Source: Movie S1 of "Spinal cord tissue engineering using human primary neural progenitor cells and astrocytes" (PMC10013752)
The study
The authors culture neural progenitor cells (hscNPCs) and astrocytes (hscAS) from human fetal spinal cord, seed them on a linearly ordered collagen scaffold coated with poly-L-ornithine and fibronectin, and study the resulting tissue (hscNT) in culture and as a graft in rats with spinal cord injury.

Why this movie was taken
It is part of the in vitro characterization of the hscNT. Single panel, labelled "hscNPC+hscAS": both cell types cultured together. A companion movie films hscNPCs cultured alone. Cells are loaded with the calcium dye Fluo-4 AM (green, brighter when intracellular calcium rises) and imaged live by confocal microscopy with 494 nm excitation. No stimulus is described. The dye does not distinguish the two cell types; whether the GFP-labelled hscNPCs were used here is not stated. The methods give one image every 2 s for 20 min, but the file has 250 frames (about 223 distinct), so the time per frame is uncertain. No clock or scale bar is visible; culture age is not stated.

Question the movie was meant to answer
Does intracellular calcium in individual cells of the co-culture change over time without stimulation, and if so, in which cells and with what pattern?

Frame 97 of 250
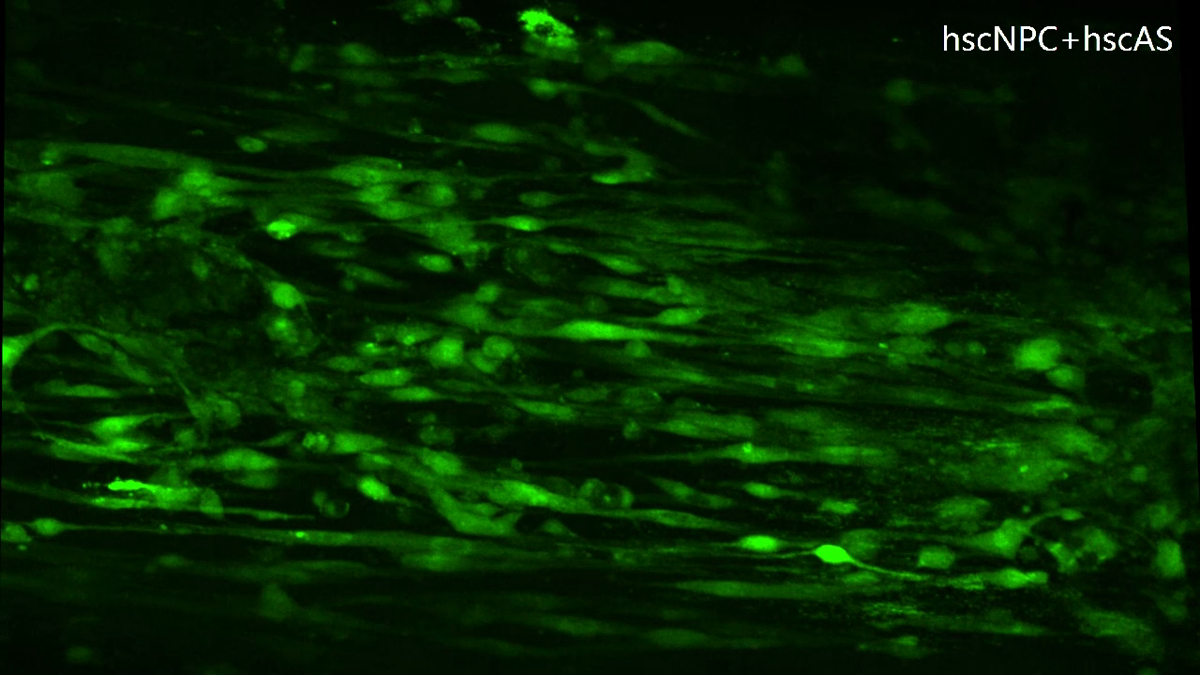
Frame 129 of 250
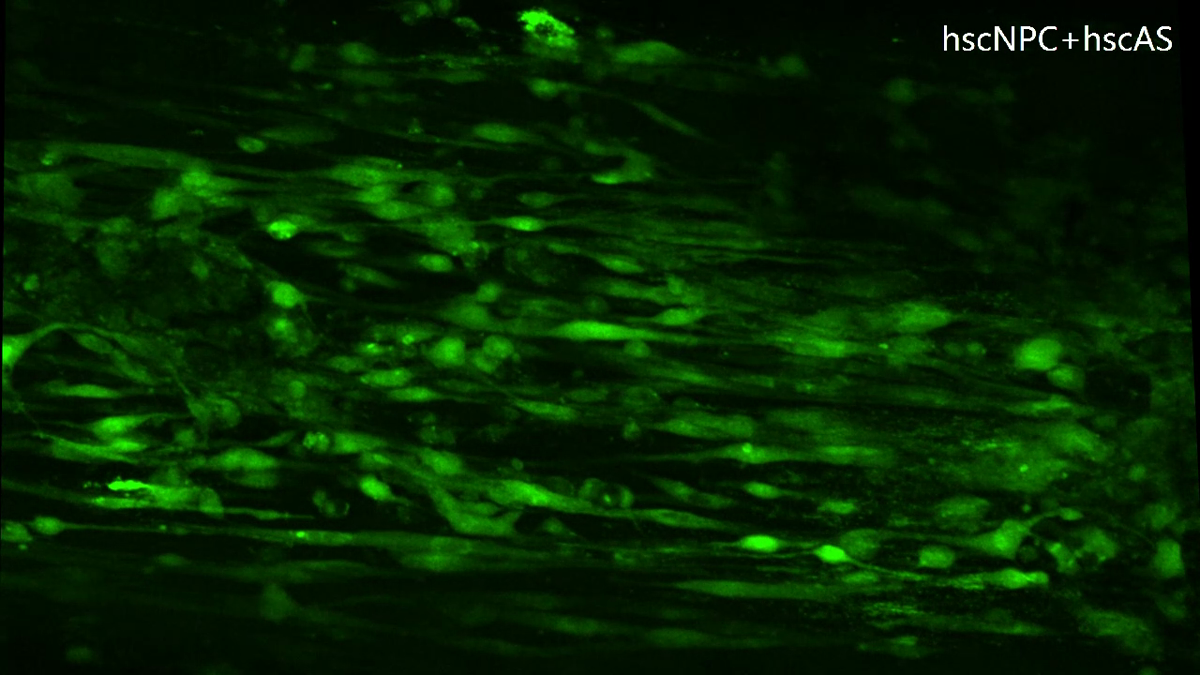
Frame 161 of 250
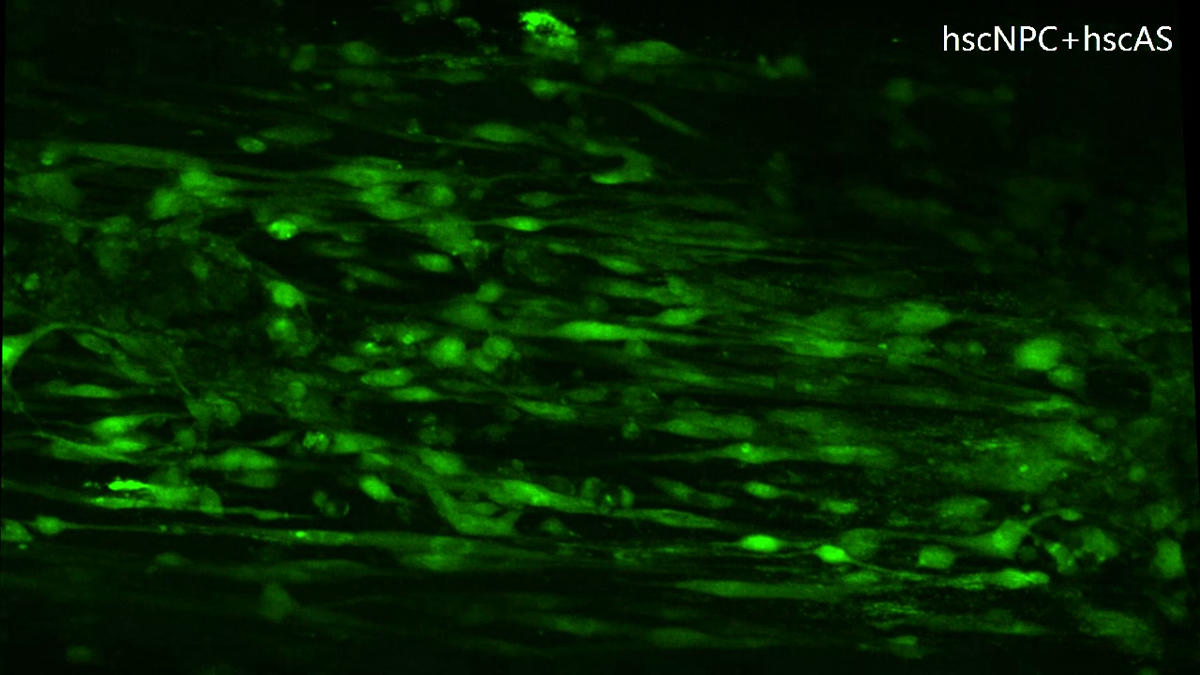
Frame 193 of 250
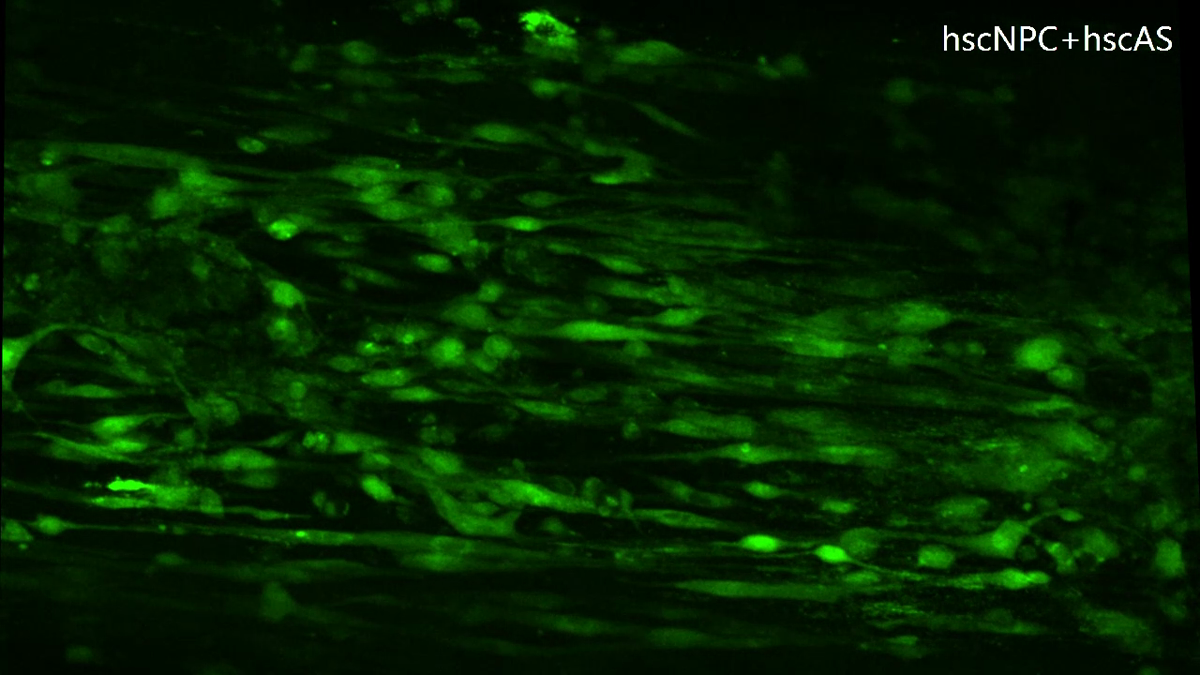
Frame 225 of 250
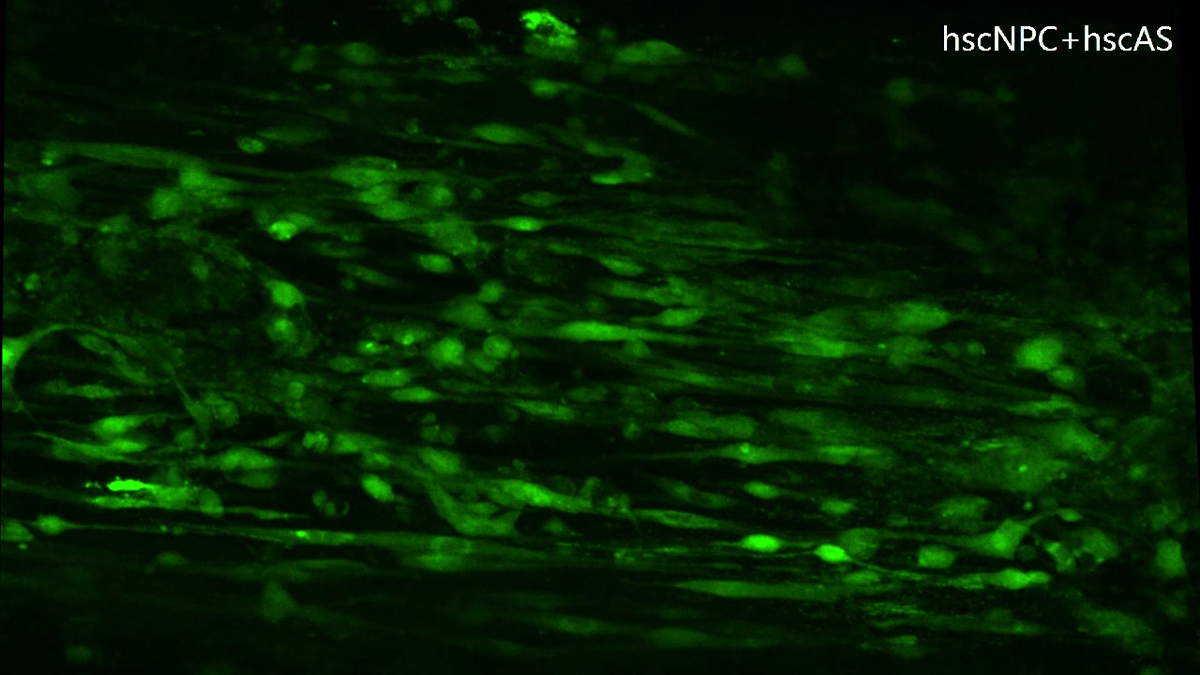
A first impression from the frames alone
One cell switches to a raised signal that outlasts its peak by over a hundred frames. Its soma and both processes are barely traceable through frame 86, bright at 93, and still clearly visible at 250 although the rest of the culture fades. A plain transient should return to baseline, so this looks more like a move between two calcium states. Store-operated entry after ER release, a depolarized plateau or damaged clearance could each hold calcium up. Fluo-4 cannot exclude a small focus change, though nearby structures do not sharpen obviously.

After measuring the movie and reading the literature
One cell's calcium jump never fully resets
In an unstimulated human spinal-cord co-culture, one slender cell (1 of 6 surging sites measured) showed a sudden calcium-dye surge that decayed only partly and then stayed above its old level for the remaining 120 or so frames, for reasons the film cannot show.

What is untested comes first. This is one cell, one event, one film. No channel was blocked, no z-stack or ratiometric signal exists, viability was not followed, the cell type is unknown, and filming ended before the signal resolved. A switch between two calcium states therefore cannot be claimed.

The surge is real. A slender bipolar cell holds a flat signal for 90 frames; its soma then rises from 125 to 230 grey levels by frame 98, and both processes follow within a few frames. Neighbouring pixels keep a median 98% of their intensity, sharpness is steady and field drift is at most 0.15 pixel. A whole cell outlined down to its neurites, with nothing else changing, is best read as a calcium rise.

Recovery is incomplete within the film. The soma falls to 183 by frame 130 and stays at 175–184 to the end. On pixels that never saturate, the peak is 2.28-fold and the late level 1.29-fold; a plateau fits much better than decay to baseline, although the trace still falls slightly. Five other surging sites keep only -0.04 to 0.14 of their rise 40 frames after peak, against 0.27 for this cell's unsaturated soma margin at frames 141–160. So 1 of 6 measured sites stays up.

Several results narrow this. I first thought the elevation was mainly somatic; a direct test says no, since near processes retain a similar fraction, 0.15–0.36. The distal right process returns to its raw baseline and looks raised only after correcting for fading. The soma image shifts by up to 0.44 pixel late, though by only 0.02/0.12 pixel at frames 131–150, when the residual is already there. Slow swelling or tilt may add to the last frames. The first reader also understated the starting brightness: the soma was visible before frame 91.

Movie S2, progenitors alone, gives no equivalent (0 of 1); its one abrupt brightening is a moving cell. It is a weak control.

The paper reports spontaneous surges in one sentence, with no trace; Figures 1, 2, S3, S4 and S5 contain no calcium data. The nearest known result is spontaneous events up to about 200 s in striatal neurons and astrocytes (PMC3893197); store-operated maintenance has been proposed for events of about 300 s, and spontaneous deregulation occurs in occasional cultured neurons. Slow recovery from a large load, truncated by the end of filming, is the likeliest account. I score it low: a sound measurement of an ordinary kind of event, with the mechanism open.

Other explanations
(1) Focus, shift or swelling: about 10% as the main cause of the residual, not of the surge. For: late soma displacement up to 0.44 px and a brighter upper margin. Against: only 0.02/0.12 px at frames 131–150, when the residual is already present; neighbours unchanged at onset. (2) Stress, phototoxicity or early deregulation: about 15%. For: HBSS washes and repeated blue light, spontaneous deregulation in occasional cultured neurons, and another surging cell in this film, (631,496), changes shape and dims late. Against: partial recovery, no obvious blebbing or dye loss. Viability unknown. (3) True plateau depolarisation or store-operated entry: about 15%; plausible, untested. (4) Fading-correction artefact: excluded for the soma margin and near processes, which stay up in raw values; not excluded for the distal right process, where elevation depends on correction. (5) Display saturation: does not create the residual (never-saturated pixels show it) but makes peak size and core values unreliable. (6) Repeated small surges summing: bumps near frames 155, 178 and 210; not excluded, overlaps with (3).

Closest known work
Nearest: PMC3893197 (opened): spontaneous slow calcium events up to about 200 s in mouse striatal putative neurons and astrocytes, store- and IP3-receptor-dependent. Same: spontaneous, minutes-long, single cells. Differs: slice, ratiometric dye, baselines subtracted, events counted as ending. What is left as new: only that one human fetal spinal co-culture cell had not returned when filming stopped. PMC6927941 (opened): events about 300 s; suggests store-operated channels could maintain them. PMC10673841 (opened): touch-evoked plateaus of about 42 s in cultured cortical neurons, persisting in neurites, returning to baseline. PMC9313431 (opened): glutamate-driven delayed deregulation, a sudden Fluo-4FF jump that rarely recovers, with occasional cells deregulating before glutamate. PMC2835761 (opened): Fluo-4 can itself induce 10–100 s spikes. PMC11452489 (opened): depolarisation plateaus under neuronal transients, far shorter. PMC8534573 (opened): rat neural stem cell oscillations with a 20 s running normalisation. PMC7642238 (opened): spikes and slow waves in human neurons with Fluo-4; no lasting plateau in the passages read.

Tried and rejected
Withdrawn: soma-restricted residual; near processes retain a similar fraction. The failed soma-shift test was rerun and shows late displacement. Field drift, onset defocus and saturation were tested as causes of the surge and rejected. Comparison surges (631,496), (68,424), (1119,518), (89,391) and (579,374) come down; (89,391) is a slow hump falling below its start (-0.52 at +60), and no fading correction was applied to these five. (1119,518) is dim and surges again (0.45 at +60). Late brightening at (721,565), first seen near frame 226, cannot be followed long enough. Delayed slow rise near the right process end, (1035,581), 110 to 134 then 118, was not pursued as spread. Left far segment keeps 0.57–0.58 but overlaps a bright body that was already rising, so it is not counted. Half-rise at frames 92–93 in the soma and 94–98 in the processes is too coarse to separate diffusion from propagation.

